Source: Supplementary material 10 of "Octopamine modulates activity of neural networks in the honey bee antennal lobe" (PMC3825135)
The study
The authors load projection neurons of the right antennal lobe of living, restrained pollen-forager honey bees with the calcium dye Fura2-dextran. They record background activity and odor responses before, during and after bathing the brain in octopamine (1 mM, then 10 mM, then saline wash).

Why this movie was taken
By file order and size it appears to be one of a set of odor-response movies (1-nonanol, 1-hexanol or 2-heptanone; before treatment, 1 mM, 10 mM or wash). Which odor and condition it shows is not labelled; 1 mM octopamine is a guess from file order. Each coloured patch is one glomerulus on a black background, one panel. Colour is false-coded calcium signal (340/380 nm fluorescence ratio): towards red is higher, towards dark blue lower. Odor recordings were made at 5 Hz, with 30 frames before a 2 s odor pulse; that each movie frame is one recorded frame is assumed. No clock, scale bar or stimulus mark is visible in the first or last frame.

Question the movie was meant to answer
Does calcium change in the glomeruli around an odor pulse, in which ones, in which direction, and for how long?

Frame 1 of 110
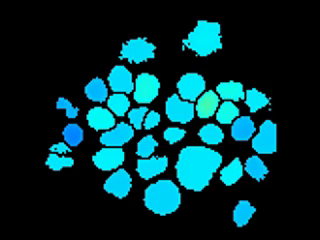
The movie shows projection neurons of a honey bee's right antennal lobe, grouped by the glomerulus that holds their dendrites. In the bee, receptor neurons on the antenna converge by type onto roughly 160 glomeruli. There they excite projection neurons, while local interneurons, many of them GABAergic, inhibit within and between glomeruli. Projection neurons then carry the resulting odor pattern to the mushroom body and lateral horn. Fura2-dextran was loaded into these output cells, so the ratio reports mainly their own calcium, which rises as spiking and synaptic input let calcium in and falls when inhibition silences them. Octopamine, a modulator linked to arousal and reward, could shift this balance; the experiment asks how the odor pattern looks under one bath condition, unlabelled here.

About thirty glomeruli are in view, each shown at nearly one value. That value appears to be referenced to the glomerulus's own pre-odor mean, since all of them share one pre-odor average; it therefore shows departure from its own resting level, not absolute calcium or dye loading. Most sit near that common level; one glomerulus is modestly higher, with a few slightly raised ones nearby and elsewhere, and several at the lobe's margins are lower. This fits resting, ongoing activity, probably about 6 s before the odor if frames match the recording. A single frame cannot separate spontaneous fluctuation from measurement noise.

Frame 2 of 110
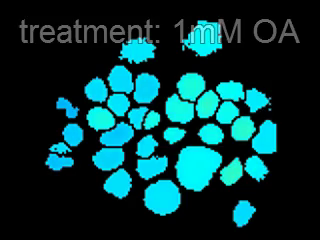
The projection neurons are in bath-applied 1 mM octopamine, as the caption now states, so the condition I called unlabelled is known; the odor is still not named. In other work on bees, the octopamine receptor AmOA1 was found on GABAergic local interneurons and many multiglomerular projection neurons, but largely not on receptor neuron terminals or uniglomerular projection neurons (PMC3807565). Through that receptor the drug would act mainly on inhibition, though other octopamine receptors could act elsewhere.

Calcium shifts slightly and in both directions, with no lobe-wide rise. One previously low glomerulus and a few of its neighbours on the same side of the lobe go up, while a glomerulus that was slightly raised falls and a few others dip. The highest glomerulus roughly holds its level, and the largest barely moves. Such scattered, opposite changes probably reflect ongoing background activity mixed with ratio noise. This single step cannot separate the two, or show what octopamine changed without a pre-treatment comparison.

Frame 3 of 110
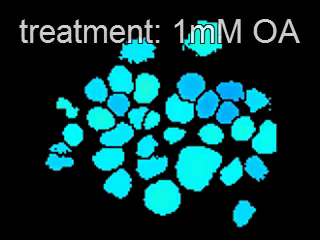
Resting activity in the projection neurons now shifts in local groups. Four adjoining glomeruli on one side of the lobe drop together, two of them from slightly raised levels to among the lowest in view, while a directly adjacent glomerulus barely changes. The highest glomerulus of the first frame is one of the four, so its raised level was brief. On the opposite side, two low marginal glomeruli and some nearby ones rise, although one glomerulus among them falls. The largest edges up only slightly.

The grouped fall could reflect a shared lull in excitation or a brief bout of inhibition from local interneurons spanning several glomeruli. Light scattered between neighbours or slight brain movement could also link them, and a single 0.2 s step is fast for calcium clearance, so noise remains possible. If the assumed timing holds, the odor has not arrived.

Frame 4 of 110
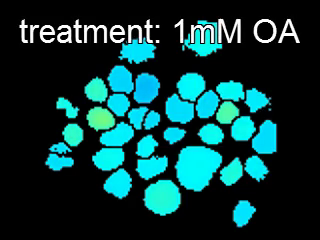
The projection neurons continue to fluctuate glomerulus by glomerulus, and the shared dip of the last step does not last. All four glomeruli in that group rise again, but unequally: one jumps from among the lowest to among the highest, while its neighbour recovers only slightly. Reversal within one sample makes a sustained bout of inhibition less likely than I suggested; brief fluctuation or ratio noise fits better.

On the opposite side of the lobe, one glomerulus reaches the highest calcium seen so far, and two near it rise less. A nearby, previously slightly raised glomerulus becomes the lowest in view, and the largest hardly changes. Such opposite changes argue against a lobe-wide drift in illumination or dye signal.

Other bee recordings show brief, glomerulus-specific spontaneous calcium transients in projection neurons. The new peak could be the start of one, if it persists over the next samples. On the assumed timing, this is still before odor.

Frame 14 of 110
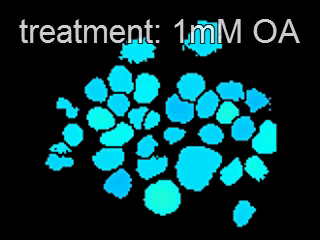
The projection neurons keep fluctuating at rest, and neighbouring glomeruli briefly change together. The peak I flagged as a possible transient was gone within about 0.4 s, so it did not persist. Over the next second its glomerulus and several neighbours on that side of the lobe fell to among the lowest levels, while up to five neighbouring glomeruli on the opposite side rose. One of those five held the highest calcium so far for about 0.4 s before easing, which suits a short spiking bout better than a one-sample error. Within another 0.4 s this contrast had reversed or faded, with isolated one-sample peaks in single glomeruli, and now most lie near the common level again.

The graded, multi-sample changes are hard to explain by independent noise in each glomerulus, so local interneurons or shared receptor input could be briefly coupling neighbours. However, opposite changes on opposite sides could also come from slight brain movement between the 340 and 380 nm exposures. The largest glomerulus drifts only slightly downward. If timing holds, odor is still over 3 s away, so this is the variability a response must exceed.

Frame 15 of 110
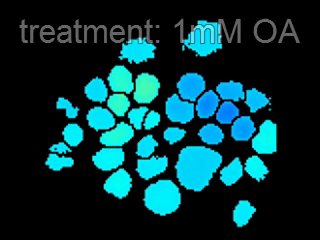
The split between the two sides of the lobe returns in a single 0.2 s step, so projection neurons in neighbouring glomeruli again change together. Three adjoining glomeruli on one side rise to the highest calcium in view, with a smaller rise in another nearby. On the opposite side a compact group drops, including one that was raised a moment ago and is now the lowest. The recurrence of this earlier pattern makes independent noise in each glomerulus less likely.

The grouping is not purely spatial, as a glomerulus beside the rising trio falls slightly and another barely changes. That could suit selective coupling through local interneurons, with shared excitation on one side and inhibition on the other. However, so abrupt a fall is fast for calcium clearance reported by this dye, and slight brain movement could recreate the same opposed pattern. The largest glomerulus dips only a little. On the assumed timing, odor is still about 3 s away, so this is not a response.

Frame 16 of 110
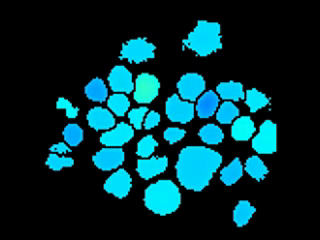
The opposed pattern between the two sides of the lobe breaks up within one 0.2 s sample, so the projection neurons did not enter a lasting state of excitation on one side and inhibition on the other. In the raised trio, two glomeruli fall back to the common level while the third stays the highest in view. In the lowered group most recover partly and one jumps to slightly raised, yet one stays low.

This weakens the selective coupling through local interneurons I suggested. Calcium usually clears more slowly than these falls, so ratio noise or brief brain movement probably contributes much of the change. A simple movement reversal should, however, restore neighbours more evenly. The glomeruli that held their high and low values are better candidates for real activity, though two samples are few. Two others near the trio's outer side now drop, while the largest barely changes. On the assumed timing, odor is still nearly 3 s away.

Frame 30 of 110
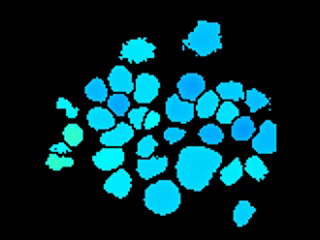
Just before the expected odor pulse, the projection neurons still show only ongoing activity, but one change now lasts. A marginal glomerulus on the side where the raised trio lay was low until about 1.4 s ago, then rose and has stayed among the highest for roughly 1 s, as a few nearby glomeruli also rose less steadily. This persistence suits a spontaneous calcium transient better than single-sample noise, probably from a burst of projection neuron spiking.

On the opposite side, a broad rise gave way within 0.6 s to lower calcium, which has persisted for about 1 s in the glomerulus beside the outermost large one; the outermost one itself had recovered by the sample before this. Weaker excitation or inhibition could explain the fall. Three adjoining glomeruli also plunged to the lowest values yet but recovered within 0.4 s, so movement or noise remains plausible there.

The high and low glomeruli I favoured earlier both lost those values within 0.4 s, so they were poor candidates. If timing holds, this is the final pre-odor sample, and the baseline is not flat.

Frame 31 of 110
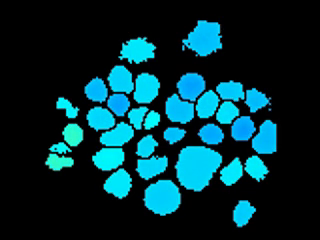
No projection neuron response is visible yet: every glomerulus keeps its value, including the raised marginal ones and the lower ones on the opposite side. Such stillness is not physiological, because every earlier 0.2 s step changed several glomeruli. This is a repeat of the previous image, and the same repeat occurs at this point in other odor movies of this lobe, so it adds nothing to the evidence that the marginal rise persists.

It also weakens the assumption that each movie frame is one recorded sample, so my statement that the previous frame was the final pre-odor sample should be held loosely. A sample near odor onset could be missing here.

The first rise of the response therefore cannot be timed to better than about 0.4 s. Odor must reach the antenna and drive receptor neurons, which then excite projection neurons before their calcium builds up, and this frame cannot show whether octopamine delays or weakens those steps.

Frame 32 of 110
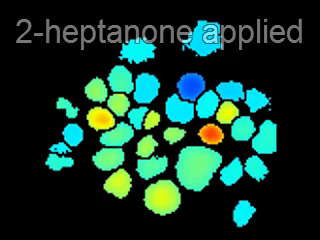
The projection neurons now respond to 2-heptanone, which the caption names as applied, with a change larger and broader than the resting fluctuations: about 21 glomeruli are clearly raised, against at most 8 in any resting sample. Calcium jumps from low to by far the highest level in the glomerulus beside the largest one. It also rises strongly in one on the opposite side, in one close to the peak glomerulus, in a small central one and in two near the lobe's lower edge, and moderately in many more, including the previously steady largest. This fits one odor activating several receptor types to different degrees, with receptor neurons exciting their matching projection neurons.

The response is not uniform excitation. One glomerulus falls to the lowest level in view while near neighbours rise slightly, probably because local interneurons suppress its ongoing firing. The most raised marginal glomerulus also drops, through inhibition or because its spontaneous transient ended. Movement poorly explains so large and mixed a pattern.

Octopamine has not abolished the response. The first pattern before treatment in the same lobe is broadly similar, except that the glomerulus beside the largest was then only moderately excited; one trial each cannot assign that difference to the drug.

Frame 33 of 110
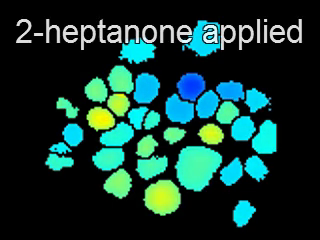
The 2-heptanone response is sharpening: excitation eases in many projection neurons while suppression spreads. The glomerulus beside the largest one drops steeply from its peak but stays among the highest, and the strong one close to it and the small central one fall almost as steeply. The active one on the opposite side falls less and is now about the highest, as its neighbour edges up. The larger round glomerulus at the lower edge nearly holds, and the largest slips slightly.

The suppressed glomerulus stays at the lowest level, and several around it, including some that had risen slightly, now fall too. This is probably inhibition from local interneurons arriving just after the receptor drive, cutting an initial burst and restraining weakly driven glomeruli. Receptor adaptation could add to the decline but would not by itself explain the spreading suppression.

So large a fall in one sample is fast for calcium clearance. However, several glomeruli fall together, and in the lobe's other 2-heptanone recordings many glomeruli also peak and drop at this same point, so chance noise is a poor explanation; a brief change locked to the stimulus valve or air puff is harder to exclude. If the timing holds, the odor is still on, making odor removal an unlikely cause.

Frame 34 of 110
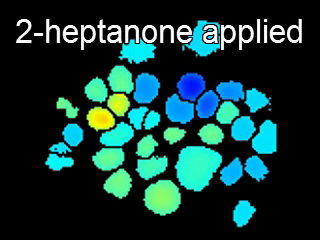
The projection neuron response is separating into sustained, fading and suppressed glomeruli. The strongest glomerulus, on the side opposite the suppressed group, climbs a little further and its neighbour also rises, so excitation there still outweighs inhibition. The glomerulus beside the largest falls again, almost to the level of weakly active ones, and the round one at the lower edge declines too. A second consecutive fall fits a genuinely brief response.

Suppression also deepens: the lowest glomerulus and its adjoining neighbours sink further, as do another between the two sides and two small ones beside the largest. Lowered calcium over three samples in the core of this group fits lasting inhibition from local interneurons better than the brief resting dips. The largest slips only slightly.

Uniform receptor adaptation cannot explain these opposite trends, though receptor types may adapt at different rates. Together, probably, unequal receptor drive and inhibition increase contrast between glomeruli. Much the same group is lowered after 2-heptanone before treatment, so octopamine is not needed for the suppression; whether it deepens it cannot be told from one trial of each.

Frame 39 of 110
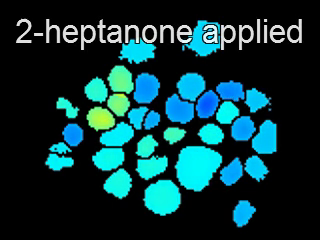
The projection neuron response to 2-heptanone is waning in most glomeruli, but it outlasts the initial burst in a small group. The strongest glomerulus declines over about 0.6 s, then levels off as the highest in view. Two glomeruli on its inner side dip briefly but regain intermediate activity. The glomerulus beside the largest, first to peak, falls all the way to its resting level. The round one at the lower edge, the largest and many others slide gradually toward the common level, and two small adjoining glomeruli fall below it; one of these was strongly excited at onset, so its sign has reversed.

This broader decline makes receptor adaptation more plausible than at the last step, probably combined with continuing inhibition from local interneurons. Lasting activity in a few glomeruli could keep odor identity available after the burst fades.

The most suppressed glomerulus fluctuates and partly recovers, yet stays below its resting level in every sample; its adjoining neighbour stays low more consistently. Inhibition is therefore lasting but not constant. If timing holds, odor is still present, although the caption is starting to fade, so early odor removal cannot be excluded.

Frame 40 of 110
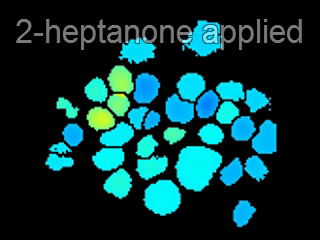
The projection neurons hold the late 2-heptanone pattern while suppression loosens on one side of the lobe. The strongest glomerulus and the upper of its two inner neighbours edge up, so excitation there has not simply kept declining. These rises are no larger than resting flicker, however, and show persistence rather than a second burst.

The clearest change is in a glomerulus touching the lowest one, which returns to the common level in a single step. The lowest and others in that suppressed group rise less, and several nearby stay low. Local interneuron inhibition is probably weakening unevenly, perhaps as receptor drive adapts, although one-sample recoveries have reversed before. The round glomerulus at the lower edge slips slightly and the largest is steady, so the lobe is not brightening as a whole.

The caption keeps fading, but on nominal timing the 2 s pulse is only just ending, so this cannot yet be called an odor-off response.

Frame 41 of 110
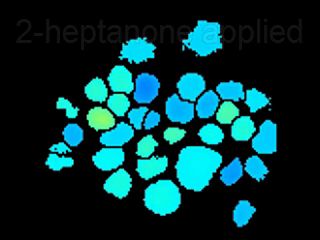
The projection neurons lose much of their remaining 2-heptanone excitation while some on the suppressed side recover. Both inner neighbours of the strongest glomerulus drop together from clearly raised to near the common level, and the strongest falls too but stays the highest. On the opposite side, two adjoining glomeruli near the formerly lowest one rise above the common level, one of them from a low value. The formerly lowest rises a little, but another nearby falls, so the release is selective.

Falling receptor drive could explain both directions: less direct excitation and less interneuron inhibition, perhaps with rebound firing in released cells. On nominal timing this is the first sample after the pulse, and the caption is almost gone, so odor removal is plausible, though odor needs time to clear.

However, the resting lobe showed similar opposed shifts between its sides, and a one-sample fall is fast for calcium clearance. Movement or noise may therefore contribute, and an odor-off response needs persistence.

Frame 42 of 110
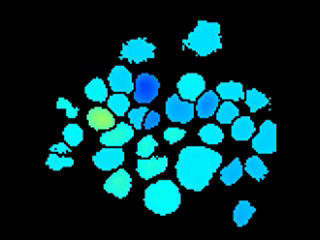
The projection neurons do not sustain the recovery I suggested. The two adjoining glomeruli that had risen on the suppressed side both fall back to about the common level within one sample, so rebound firing or an odor-off response is now poorly supported there; a brief fluctuation or noise fits better.

The 2-heptanone pattern narrows to the strongest glomerulus, which holds its raised calcium although the caption has gone and the nominal pulse is over. Lingering odor, continued receptor firing or slow calcium clearance could each maintain it. Its two inner neighbours fall further, to their resting level, so their loss of excitation in the last step was real and lasting. Another adjoining glomerulus rises modestly.

Other glomeruli diverge: a low one toward the margin returns to the common level, while one between the two sides sinks for now to the lowest in view and a small one next to it also dips. Local interneurons may still be inhibiting these, but noise is not excluded. The largest barely changes.

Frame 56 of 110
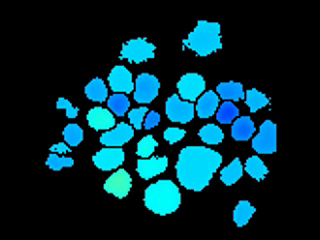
The projection neurons are losing the 2-heptanone pattern, and many settle at lower calcium as excitation fades. The strongest glomerulus stays high for about 0.6 s, falls over the next 0.8 s to slightly above its resting level, and lingers there for about a second before dipping and turning up a little. This graded decay fits waning receptor drive and calcium clearance better than noise.

Suppression now follows excitation in several glomeruli. The glomerulus between the two sides sinks further, then recovers over about 1.4 s, a gradual course that makes real inhibition, probably from local interneurons, more likely than the noise I left open. Its small neighbour, strongly excited at onset, stays low for nearly 3 s, and an inner neighbour of the strongest also sinks below its resting level. On the opposite side three adjoining glomeruli stay mostly low for over 2 s. Inhibition or an after-response lull in spiking could each explain this.

The glomerulus beside the largest, which led the odor response, rises again for about 1 s and returns to the common level, perhaps through spontaneous or rebound firing. The largest drifts slightly down. The raised glomerulus at the lower edge needs further samples.

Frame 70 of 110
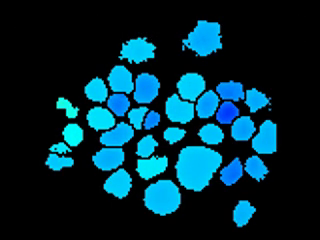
The projection neurons have largely returned to ongoing, glomerulus-specific activity, with no second odor-like burst. The raised glomerulus at the lower edge falls to the common level within about 0.4 s and stays there, so it was a transient. The round one beside it declines slowly, but so do most glomeruli, continuing a slight downward drift present before the odor, so residual calcium clearing need not be involved.

The glomerulus between the two sides sinks again, to the lowest value of the movie, and is low for about 1 s together with an inner neighbour of the strongest. It then returns to the common level as an adjoining glomerulus peaks; that inner neighbour recovers only partly. Several samples of shared fall argue against single-sample noise. Release from local interneuron inhibition could cause the recovery.

On the opposite side a group of neighbours drops for about 0.4 s. One of the formerly suppressed pair stays below its resting level throughout, while its partner recovers and briefly peaks, so suppression persists in one of the two.

Two marginal glomeruli on the other side end raised. One climbs within 0.6 s and the other over only the last step, too brief to call a shared spiking bout.

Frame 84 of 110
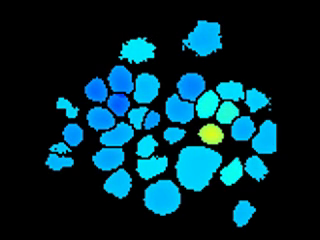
The projection neurons remain spontaneously active, and the glomerulus beside the largest, the same one that led the odor response, fires two separate calcium bouts. It rises over 0.4 s to well above rest, is back at the common level 0.4 s later, and in the next sample jumps higher still, its strongest calcium since the odor response. Two nearby glomeruli, and another beside the largest, rise from low levels with the second peak. A burst of spiking could explain this, perhaps with drive shared through local interneurons or common receptor input. If timing holds, the pulse ended over 8 s ago, so a direct odor response is unlikely.

On the opposite side several neighbours fall modestly. Movement may contribute, but the largest barely changes, and movement alone poorly explains so concentrated a peak. Persistence in later samples would strengthen the burst reading.

One glomerulus on that opposite side, the inner neighbour of the strongest odor responder, stays low throughout, suggesting reduced drive or lasting inhibition after its strong odor excitation; slow drift in its baseline is also possible. The two raised marginal glomeruli drop within 0.4 s and do not regain their peak.

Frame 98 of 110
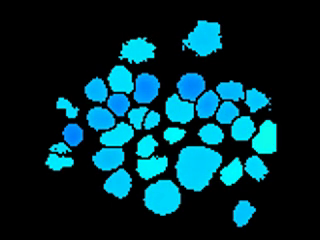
The projection neurons' late burst dies away and ongoing activity returns, about 11 to 12 s after the nominal pulse. The peak glomerulus beside the largest edges up further for one sample, is still clearly raised 0.4 s into the interval, then reaches its resting level within about 0.6 s. Raised calcium over three samples, falling in steps, supports a spontaneous spiking burst followed by calcium clearance, rather than one noisy sample.

Its two raised neighbours first climb with it, one peaking with it and the other one sample later. They then part: the first falls sharply and mostly stays low, while the second swings repeatedly between high and intermediate levels. Shared drive through local interneurons or common input is therefore brief at best. On the opposite side the strongest odor responder is low for about a second before returning to its resting level in one step, probably after inhibition or a pause in excitation.

Two glomeruli beyond the largest, near the margin, are raised together for about 0.8 s. The low group on the opposite side recovers unevenly, with repeated reversals, and the inner neighbour of the strongest stays low for about 2 s before it recovers and slips again. The largest is steady, and no 2-heptanone pattern re-emerges.

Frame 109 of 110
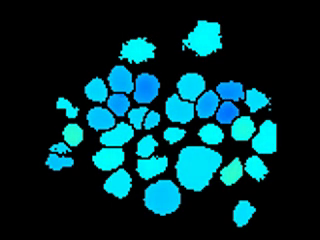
The projection neurons produce another spontaneous bout, nearly 14 s after the nominal pulse at its end, in a cluster on the same side of the lobe as the largest glomerulus. Two or three neighbours rise first, including again the glomerulus beside the largest that led the odor response. Within about 1 s four are raised, then the peak passes to two on the inner edge as the first ones fade. One early riser declines over roughly 1.2 s and ends the lowest in view, with two neighbours also low.

This staggered, multi-sample course suits real spiking bouts better than independent noise. The later low could be a pause in firing or local interneuron inhibition. Shared drive is possible, but the members peak at different times.

On the opposite side, one glomerulus stays mostly raised for over 1 s, while another recovers, then plunges and stays low for about 0.8 s. The largest stays steady, and no 2-heptanone pattern returns. Overall, the odor response was the broadest change seen, with mixed excitation and suppression over a few seconds, but ongoing activity never stopped. The pre-treatment recording shows most of the same odor pattern, so octopamine's contribution needs repeated trials.

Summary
In the bee antennal lobe, receptor neurons excite projection neurons glomerulus by glomerulus, and local interneurons, many GABAergic, can inhibit within and between glomeruli. Fura2-dextran reports mainly projection neuron calcium, here in 1 mM octopamine, shown relative to each glomerulus's own pre-odor mean. Times assume 5 Hz; a repeated image at 6.0 s makes them nominal and hides the exact onset.

From 0 to 5.8 s, calcium fluctuated at rest, with close neighbours often changing together; the two sides of the lobe sometimes moved oppositely (2.8 s), but not consistently. By 6.2 s, 2-heptanone had raised calcium strongly in about six glomeruli and moderately in many more, while at least one fell. Excitation then eased in most as suppression spread, with the strongest glomerulus staying high (6.4 to 6.6 s). Most responses waned by 8.2 s, when that glomerulus was still high; it neared its resting level at about 9.6 to 10.6 s. Several glomeruli then fell below rest, including some first excited. Later bouts recurred in the glomerulus that had led the odor response, notably at about 10, 16 to 17 and 20 s. Unequal receptor drive, adaptation and inhibition probably shaped the response; the movie shows only their calcium outcome.

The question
The movie answers this largely. Calcium clearly changes with the odor: frames 32 to 34 show a broad, mixed pattern unlike rest (frames 1 to 30), with about 21 glomeruli raised at once against at most 8 at rest. Rises are strongest in the glomerulus beside the largest and one close to it, one on the opposite side with its inner neighbour, a small central one, and two at the lower edge. Falls centre on a group on the largest glomerulus's side. The first peak eases within about 0.4 s, most excitation within 2 s, and the strongest glomerulus after about 3.5 to 4.5 s (frames 42 to 56). Late, weak changes merge with ongoing activity (frames 70 to 109).

The same lobe's pre-treatment recording shows a similar 2-heptanone pattern, with the same sustained glomerulus and suppressed group, so neither depends on octopamine. The glomerulus beside the largest led the response in octopamine but was only moderately excited before it, a possible drug effect resting on one trial each, on scales that may differ. Glomerular identities, exact odor timing and octopamine's effect remain undetermined without maps, a stimulus record and repeats. No air-only trial was examined, so a mechanical part of the first peak is not excluded.

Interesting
First, excited glomeruli follow different time courses: the one beside the largest fades fast, while the strongest on the opposite side outlasts the nominal pulse. This holds in the pre-treatment, 10 mM and wash recordings too in that the latter is sustained. With 1-nonanol in 1 mM octopamine, the glomerulus beside the largest instead stays high well beyond the pulse, so its fast fading belongs to the odor rather than to its cells or dye. Receptor adaptation or local inhibition may differ by odor. I am confident of the difference, not its cause. Receptor neuron imaging and varied pulse lengths would test it.

Second, suppression shifts between glomeruli. The one lowest at 6.4 s is near the common level by 8.2 s, when one between the two sides is lowest and then recovers over about 1.5 s. A small central glomerulus switches from strong excitation to nearly 3 s of low calcium, as it also does before treatment and in 10 mM octopamine. Inhibition may arrive through separate fast and slow routes. Confidence is moderate; GABA-A-type and GABA-B receptor blockers could separate them.

Third, neighbouring glomeruli change together at rest. The correlation is about 0.5 between adjoining glomeruli and fades to around zero across the lobe, and single fluctuations usually carry over from one sample to the next, so they are not independent noise. Shared interneuron drive or receptor input could cause this, but so could scattered light, movement or smoothing. Confidence in the cause is low. Real calcium changes should move the 340 and 380 nm signals oppositely; motion tracking, longer resting recordings and paired electrophysiology would test it further.

